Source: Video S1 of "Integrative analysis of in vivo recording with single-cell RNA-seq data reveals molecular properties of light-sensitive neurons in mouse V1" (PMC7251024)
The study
The authors image calcium in layer 2/3 V1 neurons of living, lightly anaesthetised adult C57 mice during visual stimulation, sort cells by their calcium signal, and collect single cells with a glass pipette for RNA sequencing.

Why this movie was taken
It illustrates the method in one animal, with on-screen labels naming the stages. Cells about 120 µm below the surface are loaded with Cal-520 AM, a calcium indicator (brighter when calcium rises), and viewed in the two-photon 'green' channel, shown here in grey. The stimulus to the right eye is a drifting black-white grating, 5 s per presentation, 15 s between presentations, five repeats. The collecting pipette solution contains Texas Red and the green calcium dye OGB-1. Yellow arrows mark cells the authors selected, the red arrow the target cell; yellow lines mark the electrode. The authors note that the imaging frame was shifted to the left. Acquisition was 30 frames/s; playback speed is not stated. The scale bar length is not given for this video (field at most 160 × 160 µm).

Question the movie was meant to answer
Do individual neurons change calcium with the visual stimulus, and can a chosen cell's soma be collected by pipette in the living brain?

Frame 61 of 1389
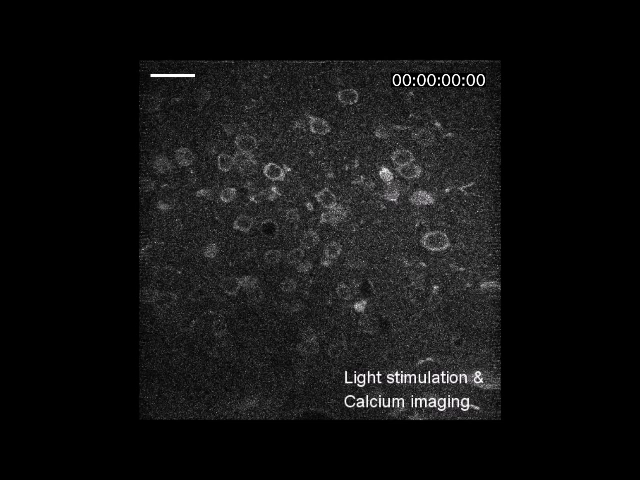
Layer 2/3 of mouse V1 is a mixed population of excitatory pyramidal cells, inhibitory interneurons and glia, woven together by dendrites and axons. Visual drive from the eye reaches these neurons through the thalamus and layer 4. When they fire, voltage-gated channels admit calcium, and pumps and exchangers then clear it, so Cal-520 in the soma reports spiking as a quick rise and slower decay. In mouse V1, neighbouring neurons often prefer different grating orientations, so one drifting grating should recruit a scattered subset. The experiment asks which cells respond, then whether a chosen soma can be collected.

The clock reads zero, and most loaded somata look like dim rings: the cytoplasm holds the indicator around a darker nucleus, which suggests that the cells are intact and calcium is low. A few compact somata are brighter and filled in. They may have higher calcium, but could equally be more heavily loaded, cut outside the nucleus, or astrocytes, since AM dyes enter glia too. Thin bright segments are probably neuronal or glial processes, and the dark round gaps are probably unloaded cells or small vessels. The population appears to be near baseline, but one frame cannot separate resting brightness from activity, so each cell must be compared with itself over time.

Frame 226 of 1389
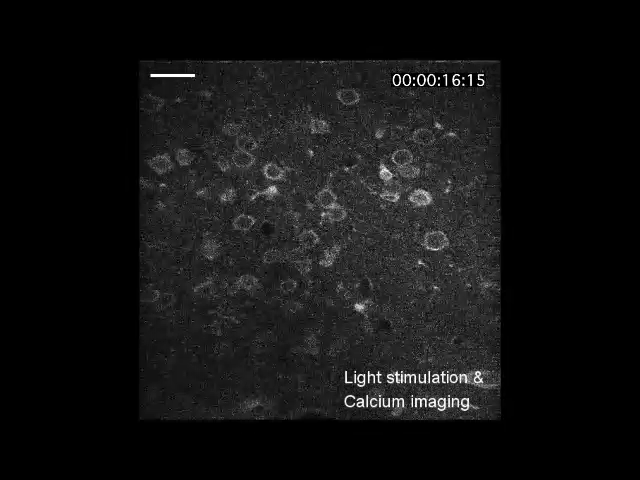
V1's first response is broad. During the first grating the neuropil, the mesh of dendrites and axons between somata, brightens across the field by up to about 20%, peaking 3 s after onset and largely fading before the bars stop. Stray light from a steady stimulus should last the full 5 s, so summed calcium in active processes explains this better. In other work on mouse V1, neuropil follows gratings more reliably than nearby somata do (PMC5519560).

Against this background only a few somata stand out, as expected if firing is sparse. The uppermost arrowed soma brightens by about a third late in the stimulus and then decays to a ring, and the arrowed soma with a close neighbour beneath it does likewise, more weakly. The lowest arrowed soma rises earlier, then again about 2 s after the grating. The arrowed cells also brightened within the recording's first second, before any grating, so they are probably spontaneously active too.

The cortex also shifts in depth, probably with a body rhythm. One bright soma that first looked filled now shows a dark nucleus, largely a matter of section, so repetition will matter.

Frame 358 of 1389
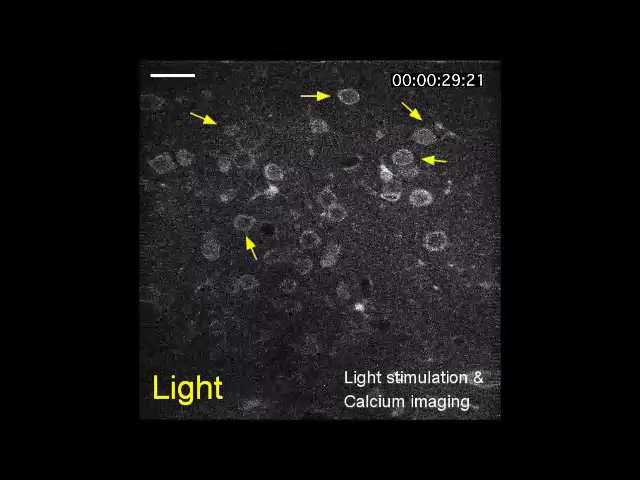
V1 answers the second grating at two levels: the neuropil brightens across the field by about 20%, half risen 1.5 s after onset, and then several arrowed somata rise well above it. The lower neuron of the nearby arrowed pair fills about 2.7 s after onset, gaining some 70%; its upper partner follows about 0.6 s later and doubles. The uppermost arrowed soma (almost 60%) and the small one on the opposite side (about 40%) brighten with the upper partner, while the soma near the dark gap gains nearly 30%. Spiking probably opened calcium channels, with calcium spreading into the nucleus as well as the cytoplasm.

The bright soma just below the pair varies by no more than several per cent, so neither the field-wide rise nor tissue movement accounts for these changes. The uppermost and upper-partner cells have now brightened during both gratings, which strengthens visual drive. The lower partner did not respond to the first, so participation varies.

The shared delay of seconds is far longer than the usual visual latency of tens of milliseconds. Bars crossing receptive fields could contribute, but so could a network burst triggered by the stimulus. Between gratings somata mostly stay near rest.

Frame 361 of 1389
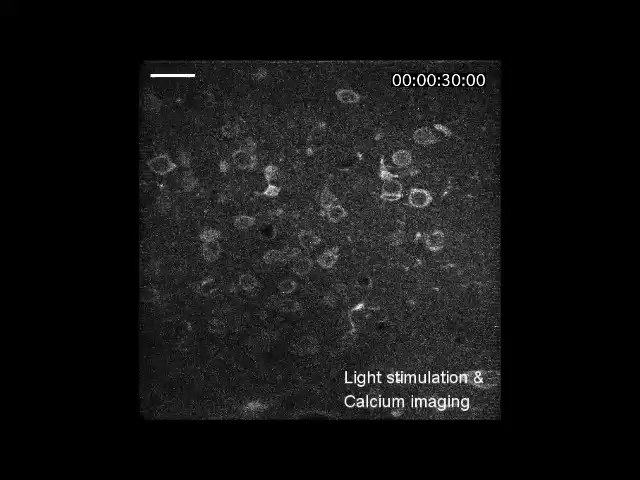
The second grating has just ended, and the responding neurons are already clearing calcium. The nearby arrowed pair reached its peaks about 1.5–2 s earlier, while the bars were still moving, and both cells have lost more than half of the gain, although signal still covers much of each soma. The fall began before the stimulus stopped, so firing probably slowed on its own, through adaptation, inhibition or the end of a network burst, and pumps and exchangers took over.

Within the same fraction of a second the cortex shifts in depth. Somata stay in place sideways while their cross-sections change: below the pair a slit-like profile opens into a full ring, the uppermost arrowed soma narrows, and deeper in the field a compact bright spot becomes a slender branched process. Calcium clearance could not reveal a new outline or branch; breathing, the pulse or a small body movement is the probable cause.

The bright soma below the pair hollows into a ring, but its total brightness hardly changes, so this movement alters shape far more than it could mimic the pair's large rises.

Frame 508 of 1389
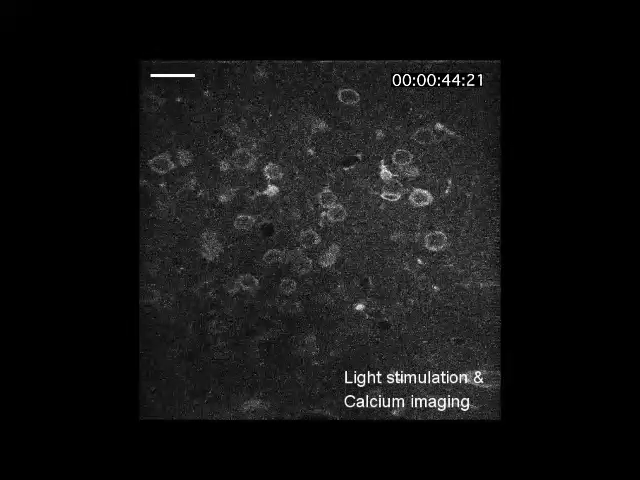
With the grating off, the arrowed neurons return to resting calcium. Both cells of the nearby pair lose half of their rise within 1–2 s of the peak; by about 2.5 s after the grating the upper one is a faint outline, while the nucleus of the lower one empties more slowly, over roughly 5 s. Pumps and exchangers clearing calcium after spiking slows would produce this decay, with slower exchange from the nucleus. The uppermost arrowed soma falls back to a ring over about 2 s as well, so it too behaves like a cell that had been active. The field-wide neuropil signal has faded with them.

Tissue motion continues but is reversible: the deep branched process shrinks to a spot, returns and shrinks again, repeating about every 2 s as sampled here, while the bright neighbouring soma alternately fills and hollows. When the branch and full ring return about 10 s after the grating, the section closely matches the earlier one, yet the pair stays dim. Section depth therefore explains the loss poorly. No comparable rise occurs for the rest of the gap, in the pair or in the neuropil.

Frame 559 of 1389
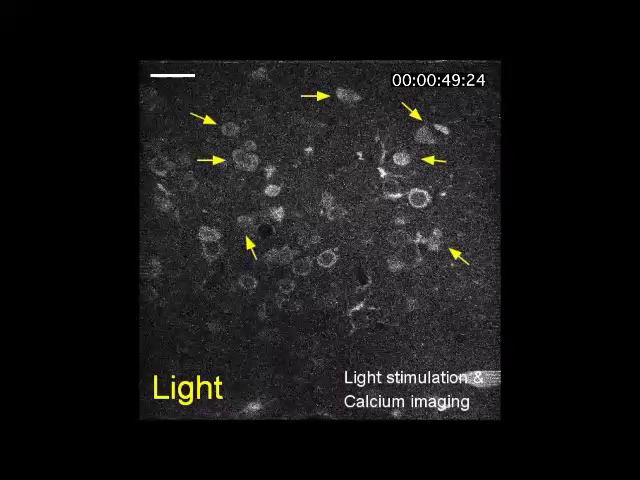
The third grating again drives V1 broadly and then selected cells. Neuropil across the field rises by about 15%, but most of the rise comes late, more than 2 s after onset, and the arrowed somata are late with it. The nearby pair stays dim for about 3.5 s; then both cells nearly double within a second, peaking about 4 s after onset. The uppermost arrowed soma and the small soma on the opposite side rise by about three quarters in the same window. The arrowed soma near the dark gap and the one below the pair gain less, roughly a third, and the sections of both keep changing.

Tissue motion explains the large rises poorly: the pair is far brighter than in earlier views of the same section, while the bright soma below keeps its hollow ring and gains under a fifth. Spiking probably opened calcium channels, with calcium spreading through cytoplasm and nucleus.

Because cells and neuropil are delayed together, a recruited network event explains the delay better than separate receptive-field positions. In anaesthetised mouse cortex, slow-wave states make sensory latencies long and variable (PMC9722264). By the end of the interval the pair has passed its peak, with the bars still moving.

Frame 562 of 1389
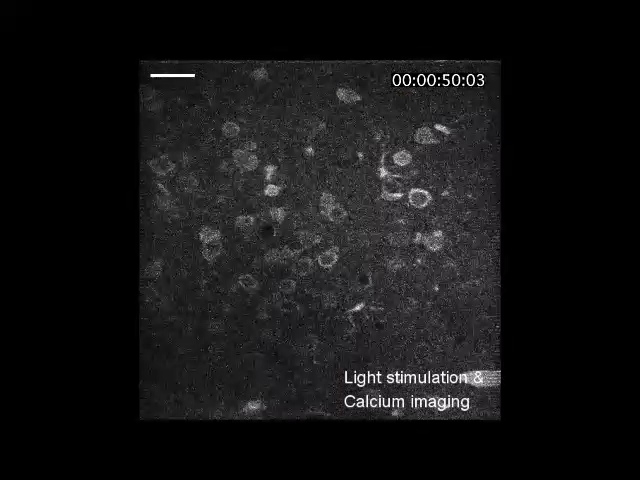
The third grating has just ended, and the responding V1 neurons still hold raised calcium, although it is already falling. About 0.3 s later by the clock, both neurons of the nearby arrowed pair keep signal across the soma and the uppermost arrowed soma stays filled, yet each has lost about half of its rise since the peak, which came before the bars stopped. Firing probably slowed during the grating; pumps and exchangers now clear calcium, and the indicator's own calcium binding slows the fall.

The tissue also changes position. Away from the pair, a round soma becomes a slanted oval and a neighbouring ring loses its outline, while the arrowed soma below the pair regains a rounder profile from clumps. Opposite changes in nearby cells within a fraction of a second point to brain movement, probably breathing or pulse. The arrowed soma beside the dark gap looks slightly clearer, but with this shift I would not call that a response. The pair's further decay is the next test.

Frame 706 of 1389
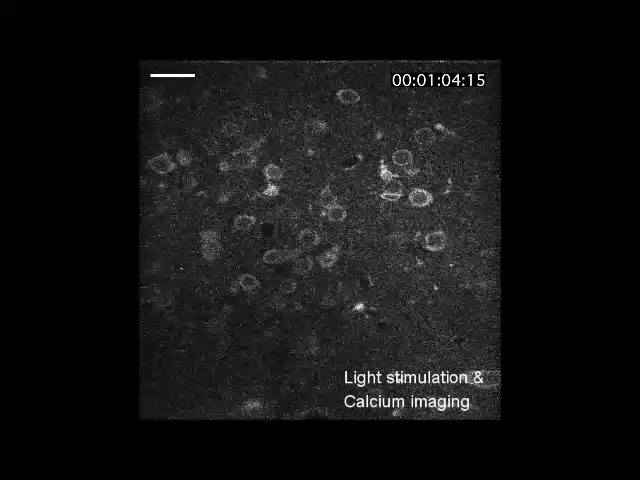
With the grating off, the responding V1 neurons return to resting calcium and stay there, passing the decay test. About 2.4 s after the last view, the upper cell of the arrowed pair has dropped from a filled disc to a faint outline and its lower partner has become a ring, with little further loss over the next 12 s. The uppermost arrowed soma also hollows and remains a ring, and the small soma on the opposite side fades within about 3 s. Pumps and exchangers have probably cleared calcium from cytoplasm and nucleus after firing fell.

The section did shift early, as a new ring appeared deeper in the field, so some of the first drop may be movement. But the pair stays dim when the deep branch partly reappears, and the bright soma below keeps its strong ring, so movement or general dye loss explains this poorly. The arrowed soma below the pair settles into a clear ring and loses its modest late gain over the same seconds; a small response is likely, but its shifting section makes it the least certain.

The uppermost and upper-partner cells have now risen and decayed around all three gratings, making visual drive the best explanation.

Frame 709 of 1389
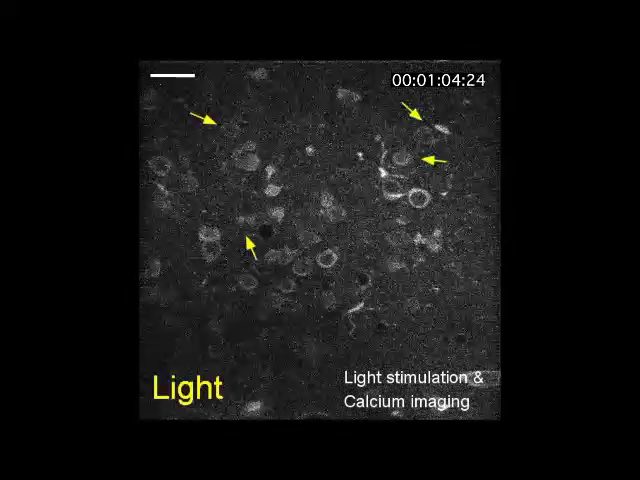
The fourth grating has just begun, and no V1 neuron yet shows a convincing calcium response; within 0.3 s by the clock, the tissue has mainly shifted in depth. The slit-like cell below the arrowed pair reopens into a ring, the soma below them breaks into clumps, and the deep bright spot becomes a branched process again. These opposite changes point to breathing or another small body movement.

Of the arrowed cells, the pair's upper neuron remains a faint outline and the small soma on the opposite side stays dim. The lower neuron of the pair looks fuller but also smaller, as expected if the section now cuts its cap instead of its nucleus. The soma beside the dark gap loses its ring. Filling elsewhere in the field is equally ambiguous. Cortical spikes may already have begun, but after the third grating's onset the pair took seconds to brighten, so silence here does not count against visual drive.

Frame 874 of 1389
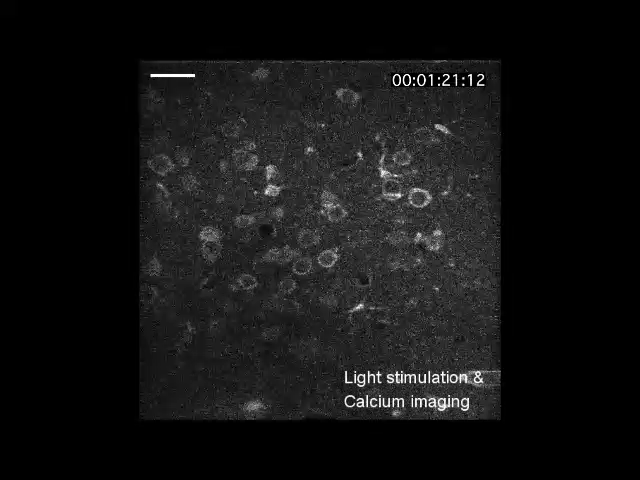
The fourth grating recruits much of the earlier group, and sooner. Neuropil again brightens across the field, by about 15%, and with it both cells of the arrowed pair rise within 2 s of onset. The lower one gains about 30%, less than before, and the upper about 70%, becoming a bright, filled disc. The small soma on the opposite side leads slightly, gaining some 40% before fading, and the soma beside the dark gap rises by about two thirds into a compact profile, its strongest response so far. The uppermost arrowed soma, active during all earlier gratings, stays near rest, and its arrow is gone.

The rise outlasts changes of section: the pair stays raised as the slit-like cell opens and closes. All the responding cells decline while the bars still move, so spiking probably stopped early and clearance took over. Such variable membership, amplitude and timing is common in V1, where ongoing network activity and anaesthetic state modulate visual drive.

For the following 11 s the arrowed cells stay near rest, and faint profiles elsewhere come and go, probably with tissue motion. The upper neuron has now brightened during all four gratings and its lower partner during three.

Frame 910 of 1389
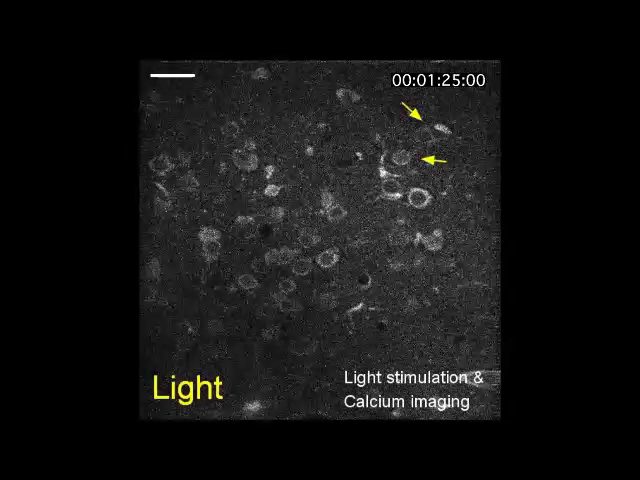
V1's layer 2/3 neurons are at rest as the fifth grating begins, and no cell shows a convincing calcium response yet. The authors' arrows now mark only the familiar pair. Its upper neuron has stayed a faint outline through the preceding 3.6 s, so calcium cleared after the fourth grating has not risen again. The lower neuron keeps its ring and looks slightly fuller at onset, but the section shifts at that moment, so this need not be calcium.

The cortex itself moves back and forth between roughly two depths. When the slit-like cell below the pair opens into a ring, the deep spot becomes a branched process and the soma beneath breaks into clumps; then all three reverse together. This coupling, also present without the grating, fits breathing or a similar body rhythm and not independent neuronal activity.

The pair has responded seconds after onset before, so its present quiet is a baseline for the last presentation, not a failure to respond.

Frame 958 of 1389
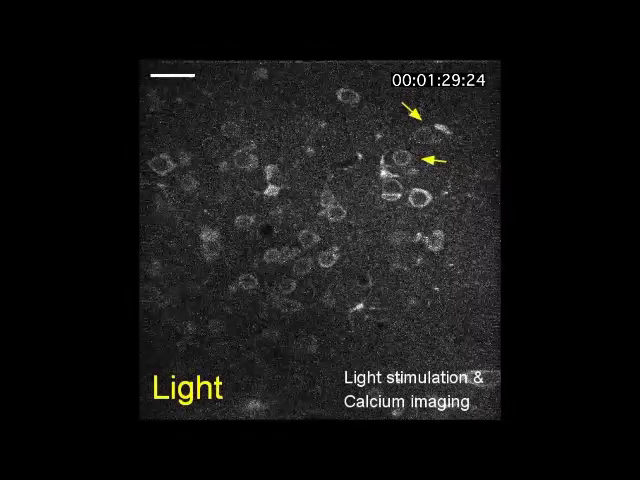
The arrowed pair answers the fifth grating with a brief, shared calcium rise that fades while the bars are still drifting. Both neurons are near rest 0.9 s after onset. By 1.5 s the upper one is a filled disc and its lower partner a much brighter ring, each gaining roughly 35–45%. They then decline, and by nearly 5 s the upper is a faint outline again. A small soma just below the pair follows a similar course. The neuropil peaks at the same moment, but by only about 10%, the weakest field-wide rise of the five.

The tissue section controls for the rise well: neighbouring somata keep much the same outlines across it, and the bright ring below brightens no more than the surrounding tissue. A short burst of spikes probably let calcium in, after which firing fell, perhaps through adaptation or inhibition, and clearance took over.

The upper neuron has now brightened during all five gratings and the lower during four, supporting visual drive. Onset varies from about 1.5 s to nearly 4 s, with cells and neuropil shifting together, so a fixed bar position explains the delay less well than fluctuating network state.

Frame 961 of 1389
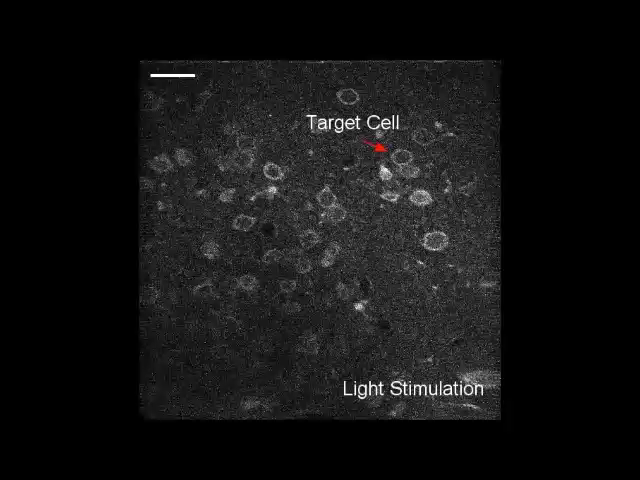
The lower neuron of the arrowed pair is now named as the target for collection. It brightened during the second to fifth gratings, though only modestly during the last two, so it is a good but variable candidate for visual drive. The upper neuron responded to all five, so the choice probably also weighed pipette access or how clearly the soma could be seen.

The target shows a thin, continuous cytoplasmic ring around a dark nucleus, consistent with an intact cell near resting calcium. Its upper partner remains a faint outline.

The clock has gone and the movie has probably cut to another moment, so differences here cannot be timed as calcium responses. The same group of cells is still recognisable, but the section differs: the cell below the pair narrows to a slit, the neighbouring bright ring fills, and a soma farther down opens into a complete ring. These mixed changes point to a change in depth, not activity. No collection is visible yet.

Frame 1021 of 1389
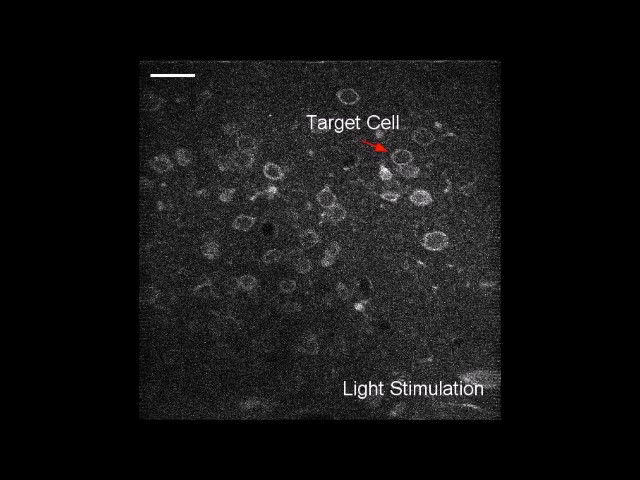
V1 shows no biological change here: the target neuron keeps the same thin Cal-520 ring around its dark nucleus, and none of its neighbours fills, hollows or moves. The cortex had been shifting continually with what was probably breathing, so such complete stillness most likely means the movie is holding one image while the target is pointed out. It therefore says nothing about whether these cells were firing or silent, even though the stimulation label remains.

The held view does show the target's surroundings more clearly. The target directly abuts a dimmer soma, and a compact bright one lies close by, so a pipette will have to seal onto and draw in one cell without taking cytoplasm from the others, which would mix their RNA. The target's upper partner, which I called a faint outline, is a dim but nearly complete ring, consistent with another intact cell near resting calcium.

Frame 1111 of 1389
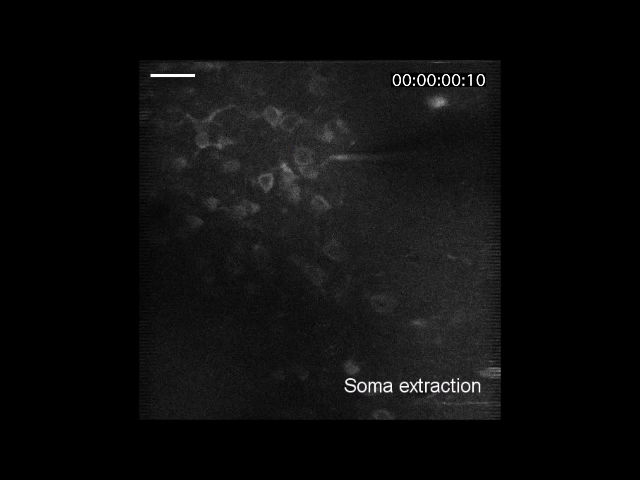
The target neuron is still in place and looks intact as soma collection begins. The movie has cut to a separate, left-shifted recording, and the authors' markers match the target, its upper partner and three neighbours to the earlier view. The dim soma still abuts the target, so these are the same cells, although their rings are broader and less sharp.

The collecting pipette has been brought through the tissue to within about one soma width of the target, and OGB-1 probably makes its narrow end visible as a bright line. A fainter strand runs from it toward the border between the target and the abutting soma; this could be the tip's edge, leaked dye or a neurite. The neighbours keep their arrangement, so the approach has not grossly torn the tissue. The haze on the pipette side may be dye expelled to keep the tip clear.

The view was held for labelling and the clock has only just started, so neither calcium changes nor a seal can be judged. No cytoplasm has visibly been drawn in.

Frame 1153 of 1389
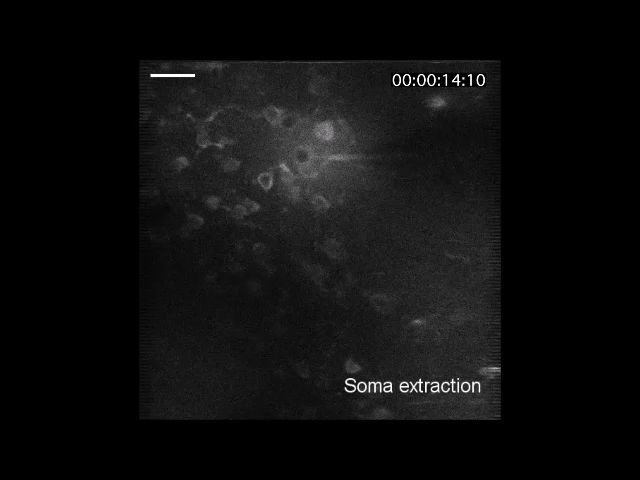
The pipette expels a pulse of solution against the target neuron, so it is still under outward pressure and has not yet sealed. For the first 11 s the target keeps its ring, and the brief fading of the pipette line is probably tissue movement. At about 12 s a jet of dye floods the space between pipette and soma and piles up against the target's near side. Two seconds later it has thinned to a haze, as expected if it diffuses through the extracellular space. OGB-1 salt cannot cross intact membranes; the target's dark core persists, so the dye has not obviously flooded the cell. The glow hides its cytoplasmic ring, so calcium there cannot be read.

The target's upper partner, the neuron that responded to all five gratings, becomes a bright, filled disc. As the haze clears it is still about 60% above its starting brightness, far more than the tissue beside it. Pressure, or potassium if the solution is rich in it, may have depolarised it and raised calcium; dye entry through a damaged membrane is also possible. More distant somata change little. No cytoplasm has visibly been withdrawn.

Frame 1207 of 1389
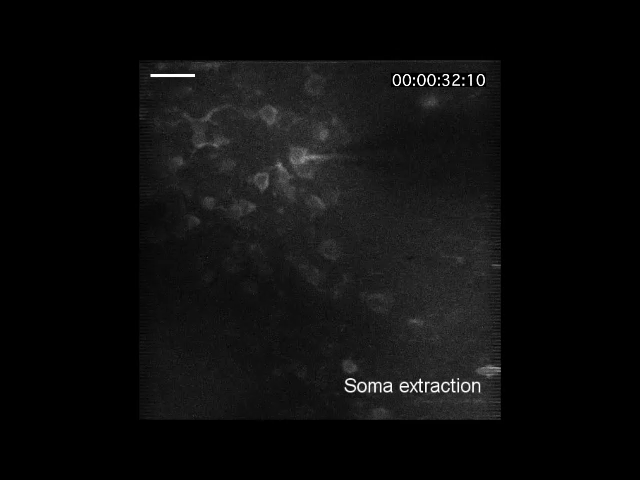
The pipette closes the gap to the target neuron, and the target then brightens sharply, the first sign that collection is affecting it. By 3 s after the last view the expelled dye has largely dispersed and the target's ring is visible again around a dark nucleus, so the first pulse left the cell intact. By about 22 s the tip lies against its near side, and the surrounding tissue has been pushed slightly the same way. At 25 s a second, smaller puff bursts at the contact point and clears within about 2 s.

Between 31 and 32 s, in a single step, the target's rim and interior brighten by about half while the abutting soma does not. Contact or suction may have depolarised it and admitted calcium, or OGB-1 may have entered through a broken membrane; steady filling would favour dye entry, decay a calcium rise. The soma still has its place, so no removal is visible.

The upper partner fades to its starting level over about 7 s, brightens again by about a third with the second puff and fades again. This makes lasting dye entry less likely than a reversible response to pressure or solution, or a pressure-driven depth shift.

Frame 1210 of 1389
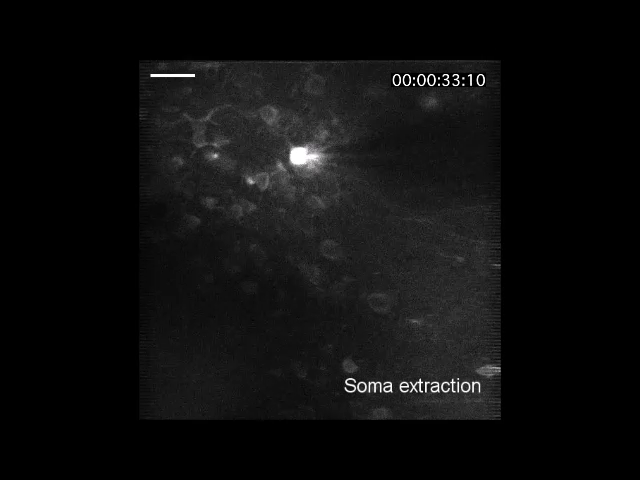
The target neuron's membrane has most likely broken open at the pipette tip, letting OGB-1 from the pipette enter the cell. Within 1 s by the clock, the modest brightening becomes a saturated signal across the whole soma, including the nucleus, far stronger than any visual response here. Small dyes pass readily through nuclear pores, which would explain the loss of the dark core. Calcium probably floods in too, brightening both OGB-1 and Cal-520, and saturation hides their separate shares. The glow has a sharp edge away from the pipette, so the remaining membrane probably still contains the dye.

The soma keeps its place and size, so it has been opened but not visibly removed. Haze beside the tip suggests some leakage or out-of-focus glow, while the abutting soma does not fill comparably.

Two compact spots appear farther away, one beside a ring-shaped soma. They could be processes brought in by a depth shift, since other outlines change too, or local calcium rises; neither visibly connects to the target.

